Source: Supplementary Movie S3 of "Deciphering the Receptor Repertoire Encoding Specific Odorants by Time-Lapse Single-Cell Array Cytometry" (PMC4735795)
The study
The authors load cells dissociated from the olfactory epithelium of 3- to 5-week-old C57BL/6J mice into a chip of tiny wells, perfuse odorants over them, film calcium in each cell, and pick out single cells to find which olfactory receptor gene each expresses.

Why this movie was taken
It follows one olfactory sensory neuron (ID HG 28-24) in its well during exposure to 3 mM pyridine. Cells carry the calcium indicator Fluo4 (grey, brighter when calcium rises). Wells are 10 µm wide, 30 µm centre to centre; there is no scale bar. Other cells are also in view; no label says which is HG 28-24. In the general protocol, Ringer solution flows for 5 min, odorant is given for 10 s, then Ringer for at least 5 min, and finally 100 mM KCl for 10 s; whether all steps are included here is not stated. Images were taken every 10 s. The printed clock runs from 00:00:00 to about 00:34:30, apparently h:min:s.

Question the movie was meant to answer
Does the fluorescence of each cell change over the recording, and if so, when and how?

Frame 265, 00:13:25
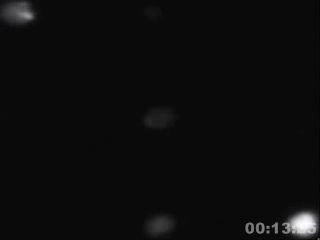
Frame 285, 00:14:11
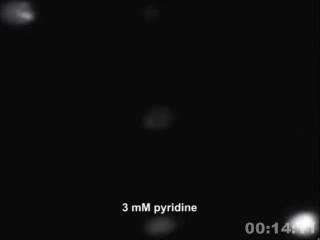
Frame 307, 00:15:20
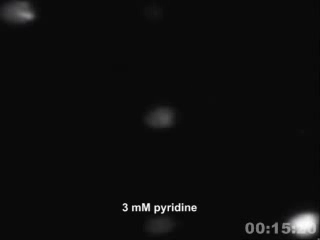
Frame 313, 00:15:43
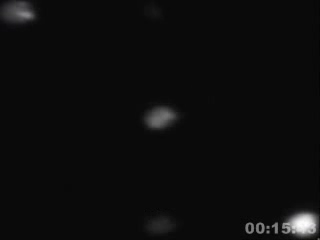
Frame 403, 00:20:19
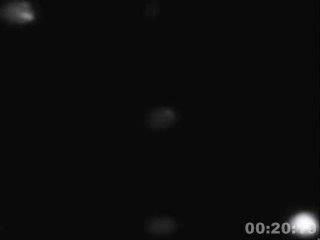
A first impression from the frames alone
Repeated calcium waves outlast the pyridine exposure by minutes. Seen: peaks at about 00:14:34, 00:16:06 and 00:17:15 are separated by partial falls, with return near baseline only by 00:19:33. Slow removal alone is unlikely, because the same cell cleared most of its high-K rise within tens of seconds. Inference: cycles of channel desensitisation and recovery, a cAMP/calcium feedback oscillation, or store release and refilling. Slow, rhythmic responses in a somatic recording would affect any analysis that scores only one peak. There are only three peaks, pictures are about 18 s apart by the clock, and the cell changes outline, so regularity is not established. If pictures were really 10 s apart, the 70 to 90 s spacing is roughly halved.

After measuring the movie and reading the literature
Smell neuron's calcium surges several times per exposure
After one marked dose of pyridine, one mouse smell neuron brightened in three separate bursts over about five minutes; the paper already plots this trace, and uneven odour delivery or spontaneous activity may explain it as well as an internal rhythm.

The cause cannot be tested on these files: there is no flow tracer, drug, external-calcium change or repeat pulse. The one available test of a cause, alignment of peaks between cells, was inconclusive.

What is seen is solid, for one neuron and one exposure. Around the 3 mM pyridine label the central cell rises to four times baseline, falls to two, rises to 5.5, dips to four, rises to five, then steps down. Baseline image-to-image noise is tiny beside these swings; the dips survive every ROI size, cell area hardly changes, and other cells do not follow. The same cell's high-K response is one peak, and 10 of 10 high-K cells in Movie S1 give one main peak, so slow clearance cannot make the repeated rises. Two unequal intervals (94 and 76 s) do not establish a rhythm, and no travelling wave is resolved.

The paper already shows this. Figure 6a plots HG 28-24 with the same peaks; seven points match the movie within 1.5 s and set the image interval at 18.7 s. The text calls the cell a pyridine responder without comment on the peaks.

Timing in the movie needs care. The figure's 3 mM bar begins about 107 s before the movie's label; the other labels agree within about 30 s. Onset is prompt by the movie, 80-100 s late by the figure. The response outlasts the marked exposure either way, but odorant at the cell was not measured; chamber exchange takes about 49 s and the pump circulates solution.

Three causes remain. Uneven delivery (35%): HG 28-24's first two peaks coincide with HF 16-08's, but over 4 responders alignment is p=0.08, and 0.37 if one image of slack is allowed; responders start and stop at different times, and nine high-K cells in Fig. 4b show no echo peaks. Intrinsic cycling (30%): cell-specific timing fits, yet adaptation recovery in isolated cells is about 10 s. Spontaneous or damage-related activity (25%): the high-K-responsive neighbour made its own multi-peaked, minutes-long rise before 3 mM pyridine, perhaps after contact with a particle, and HG 28-24 had a transient before any odour; but the central cell was otherwise quiet until pyridine.

The observation is real and already plotted; its mechanism is open. The remaining use is practical: a one-threshold score ignores response shape, and the movie's labels should not be used to time the response.

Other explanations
R1 Intrinsic calcium cycling after odour, about 30%. For: timings differ between responders; high-K gives a single peak. Against: recovery from ciliary adaptation in isolated cells is about 10 s in an opened review, far shorter than 76-94 s; no store, cAMP or external-calcium test; n = 1 cell and 3 peaks. R2 Spontaneous or damage-related activity, alone or added to an odour response, about 25%. For: the bottom neighbour, 1 of 1 other clear high-K responder in view, has a minutes-long rise from frame 187 with peaks at 205, 223, 271 and 283, beginning before the 3 mM dose on either timing; HG 28-24 has a transient at about 46 s in Fig. 6a before any odorant. A bright particle beside the neighbour at frame 181 may have set it off, which weakens this example. Against: the central cell is quiet for the rest of the pre-pyridine movie, and Olfr166 responds to pyridine in HEK293T cells. R3 Focus, motion, illumination, bleaching, compression, under 5%. R4 Slow dye or calcium clearance alone, under 2%. Mixtures of the first three are possible.

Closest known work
Nearest: PMC4735795 (opened), Fig. 6a, the same trace from the same cell; nothing in the observation is new beyond it. Left over: only the measurement of dips against noise and the label-bar mismatch. PMC11446836 (opened, passages): adaptation in isolated olfactory cells lasts seconds with recovery in about 10 s; no minute-scale repeated peaks in the passages read. PMC7198493 (opened, passages): OMP buffers cAMP in mouse olfactory neurons; firing over seconds, not somatic calcium series. PMC10997700 (opened, passages): zebrafish epithelium, 10 s pulses plus high-K; similar protocol, no oscillation hit. PMC9960254 (opened, passages): ciliary calcium segregation; no oscillation hit. PMC8953358 (opened, passages): mitochondrial stores in fly olfactory neurons; different question. From memory only, untested: oscillatory odorant responses of vertebrate olfactory cells are described; ten searches did not retrieve them.

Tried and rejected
Focus, motion, outline; whole-field flicker; overlay text in the bottom ROI (ROI moved); multiple peaks as a general feature of cells or camera (10 of 10 S1 cells single-peaked); 10 s frame spacing; simple wash-out alone (calculation). Peak alignment as proof of pulsed delivery: not significant, p=0.06-0.09, and 0.37 with one-image tolerance. Earlier 45% for uneven delivery lowered to 35% after a check and Fig. 4b.

